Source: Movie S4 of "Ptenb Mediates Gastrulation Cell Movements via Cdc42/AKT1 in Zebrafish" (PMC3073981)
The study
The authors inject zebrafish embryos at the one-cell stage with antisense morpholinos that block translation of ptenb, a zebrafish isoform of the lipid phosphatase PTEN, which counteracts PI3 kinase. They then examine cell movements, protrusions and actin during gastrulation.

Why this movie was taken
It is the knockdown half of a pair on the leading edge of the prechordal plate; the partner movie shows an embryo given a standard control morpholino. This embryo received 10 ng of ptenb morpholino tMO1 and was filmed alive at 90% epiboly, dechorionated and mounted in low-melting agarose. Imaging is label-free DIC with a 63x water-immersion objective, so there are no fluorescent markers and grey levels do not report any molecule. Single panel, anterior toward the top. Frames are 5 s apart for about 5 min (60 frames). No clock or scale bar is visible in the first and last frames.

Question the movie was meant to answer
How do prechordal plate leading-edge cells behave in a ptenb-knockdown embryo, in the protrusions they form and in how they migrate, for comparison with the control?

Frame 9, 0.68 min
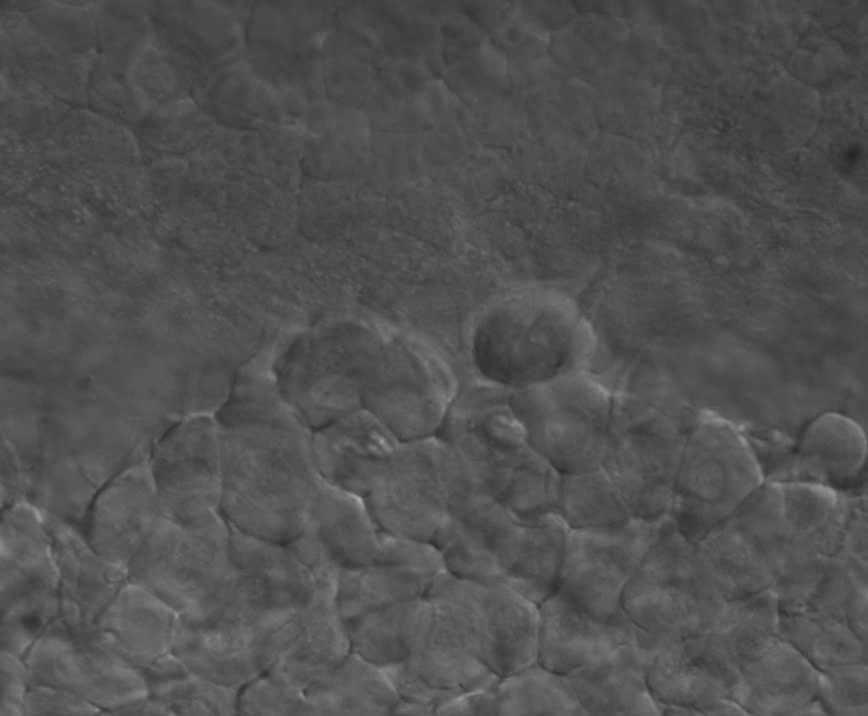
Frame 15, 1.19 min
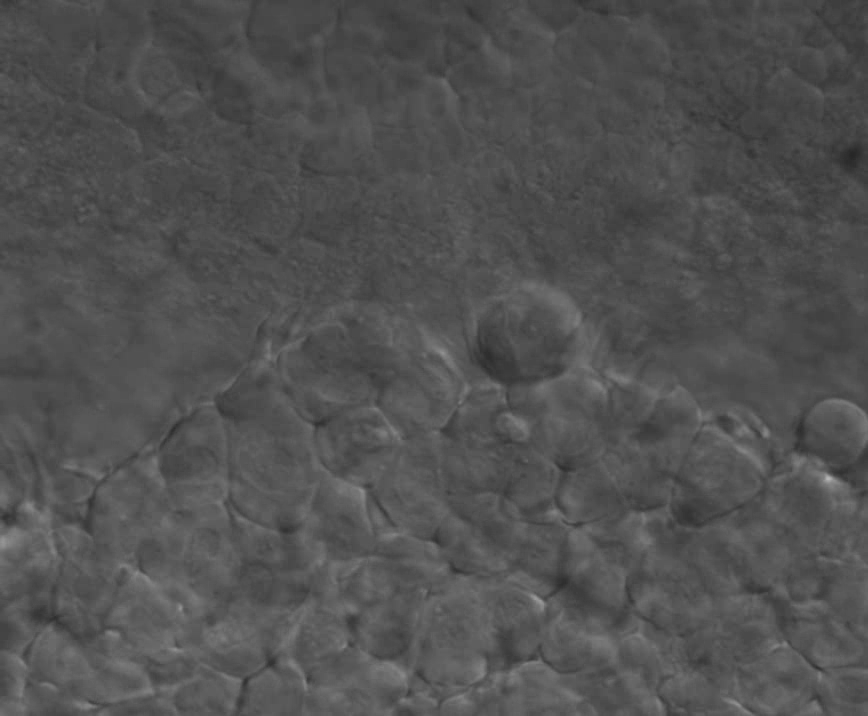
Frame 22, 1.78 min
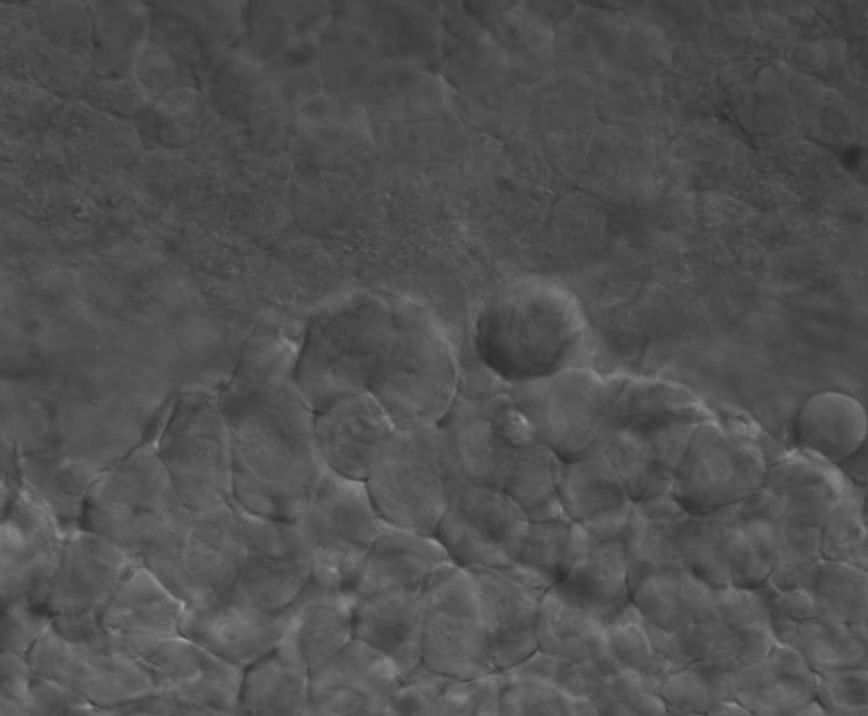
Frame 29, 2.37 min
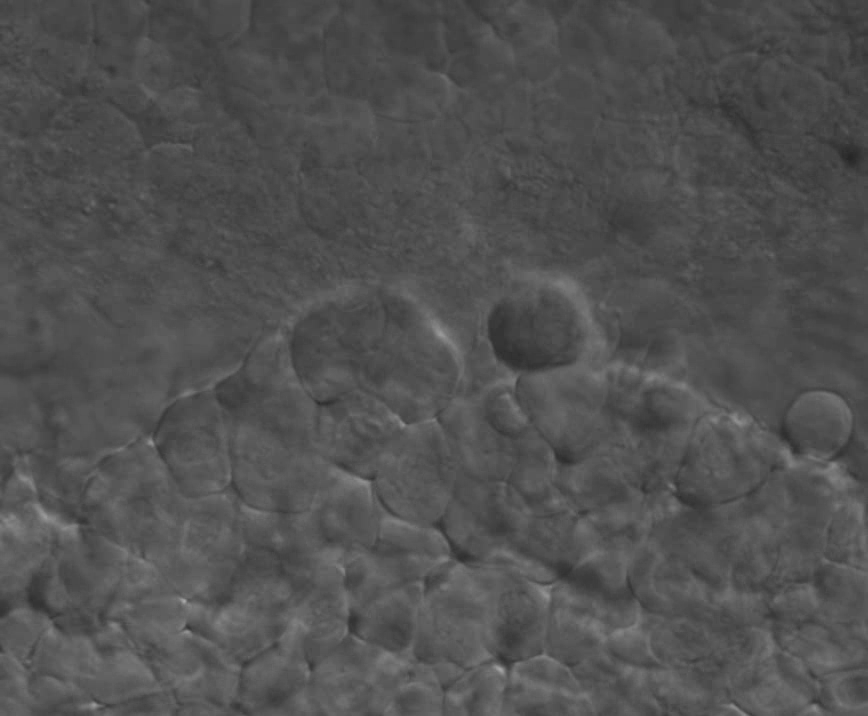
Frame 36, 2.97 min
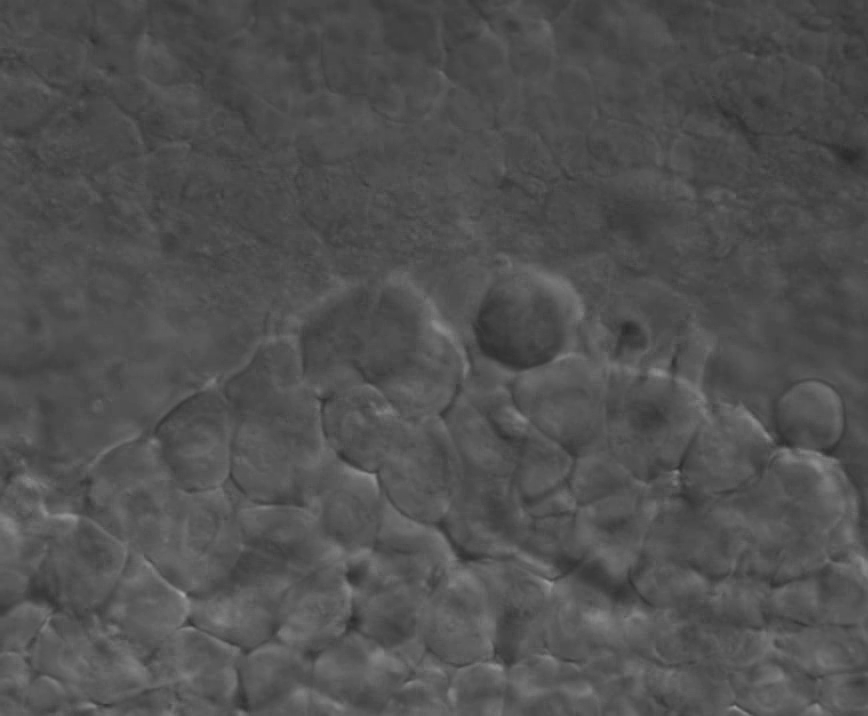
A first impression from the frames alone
One cell-cell junction repeatedly produces protrusions. Seen: a thin spike stands at this junction from about 0.08 to 0.5 min. Streaked processes follow at about 1.4-1.6 min, upright columns and the dark spot at 2.5-3.2 min, the corner knob at 3.3-4.1 min, and a long upright spike from about 3.9 min. At 0.08 and 4.41-4.66 min the spike is collinear with a dark line running back between or across the cell bodies. Inference: protrusions may be seeded or anchored at the cadherin contact, giving a lasting hotspot rather than random initiation along the free edge. The spikes that return on the left flank also sit near junctions. The notes follow each protrusion separately and do not consider this shared site.

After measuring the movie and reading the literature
Front-cell protrusions not clearly tied to one junction
In one migrating fish-embryo cell, 3 of 13 protrusions began where it touches its neighbour, which is not clearly more than chance, so the junction is not a dominant launch site, although a weak preference remains possible.

What the claim needs first: a 3D view to show which cell owns each spike, and a cadherin or actin marker. Neither exists here, so anchoring at a cadherin contact is untested. The spatial test that can be run does not clearly favour a hotspot.

The prechordal plate is a sheet of mesendoderm whose front cells crawl anteriorly. At the contact between two of them (A|B), three of 13 hand-marked episodes on cell B's edge begin: a sharp spike at frames 2-7, a column at about 31-36 beside the sphere's halo, and a long upright spike at about 46-60. These are real structures, and the late spike runs into B's outline.

The events said to link them lie elsewhere. Frames 21-25 show processes 33-65 px away; the dark spot and 'corner knob' bleb are centred about 25 px away; B's largest column is on its right half. With a uniform edge, 1.4 of 13 bases would fall within 10 px of A|B (p=0.15), and without the spike that prompted the idea the count is 2 of 12 (p=0.36). None of 13 sits at B's other corner. None of three left-flank spikes is near a junction, contrary to the first reader.

Some measurements point the other way. At a 6 px tolerance p=0.045. An automated contrast measure peaks at A|B in 20 of 60 frames, more than at any other offset along the edge (mean 10.1, max 18, rank p=0.031), also when the halo side is excluded; without frames 1-8 p=0.16, with both exclusions 0.06. Frames are correlated, and the measure misses most of the late spike. The hand count would probably have detected a junction share of 40% (power 0.91), not reliably 20% (0.52). So a dominant hotspot is unlikely and a weak corner preference remains open.

In the control movie processes recur by eye near one notch, but peaks within 10 px of it are no commoner than chance (8% against 12%), with excess only in a wider, post hoc window. Nothing here can be attributed to Ptenb loss.

I favour one active cell protruding along its edge, at about 62%. The paper reports the same protrusion types in control and knockdown cells and shows the early spike in Fig 8F without marking it. The nearest precedent opened is fly dorsal closure, where the protrusion inducer Enabled is enriched at leading-edge junctions; only the tissue would be new.

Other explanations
1. Weak real preference for the A|B corner (cause untested; a cadherin anchor is one version): about 25%. For: two clear spikes within about 5 px, over 3 min apart; 6 px and automated results. Against: 10 px test, loss of significance without frames 1-8 (p=0.16) or the discovery spike, none at B|C, none on the left flank. A share of 40% or more would probably have been detected (power 0.91); 20-30% might not.
2. Successive spikes from different cells or depths projecting onto the junction: about 10%. For: single DIC plane; a dark line crosses a cell body from a mid-edge left spike at frame 49, so a collinear line does not prove a junctional root. Against: at frames 51-58 the line follows B's outline. Needs z-stacks; cannot be run here.
3. Artefact (compression, sphere halo): about 3%. The sharp spikes last six or more frames; the halo affects the column and the contrast left of A|B.

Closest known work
Nearest: PMC7665897 (opened, passages). Enabled, an inducer of leading-edge protrusions, is enriched at leading-edge cell-cell junctions in Drosophila dorsal closure. Same: junction-linked protrusion machinery. Differs: epithelium with an actomyosin cable. What would be new is only the tissue (zebrafish prechordal plate), and it is not established here.
PMC2994655 (opened, passages): blebs, filopodia and lamellipodia in the same leading-edge cells; no junction analysis in the passages read.
PMC6365057 (opened, passages): protrusion rates and orientation in prechordal plate cells; no site mapping seen.
PMC4339552 (opened, passages): Sin1 and PI3K control protrusion rate and direction there; not initiation site.
PMC5651867 (opened, passages): repeated filopodial extension from nascent matrix adhesions in cultured cells.
PMC7588466 (abstract only): E-cadherin confines blebs to the front of single germ cells.

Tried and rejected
Needed and run: base-to-junction distance against a random edge (not enriched at 10 px; p=0.045 at 6 px); removal of the discovery spike (p=0.36); removal of the halo side and early frames from the automated test (mixed, p 0.03-0.16); power; second junction (0/13) and left flank (0/3); control notch (within 10 px, below chance). Needed and not possible: 3D ownership of each spike, and F-actin, membrane or cadherin markers. Not done: blinded marking and hand-marking of the control. Movies S1, S2, S5 not opened (lateral hypoblast cells at 30 s intervals, transplanted cells). Correction: my first draft ruled out enrichment too strongly; automated results leave a weak preference open.

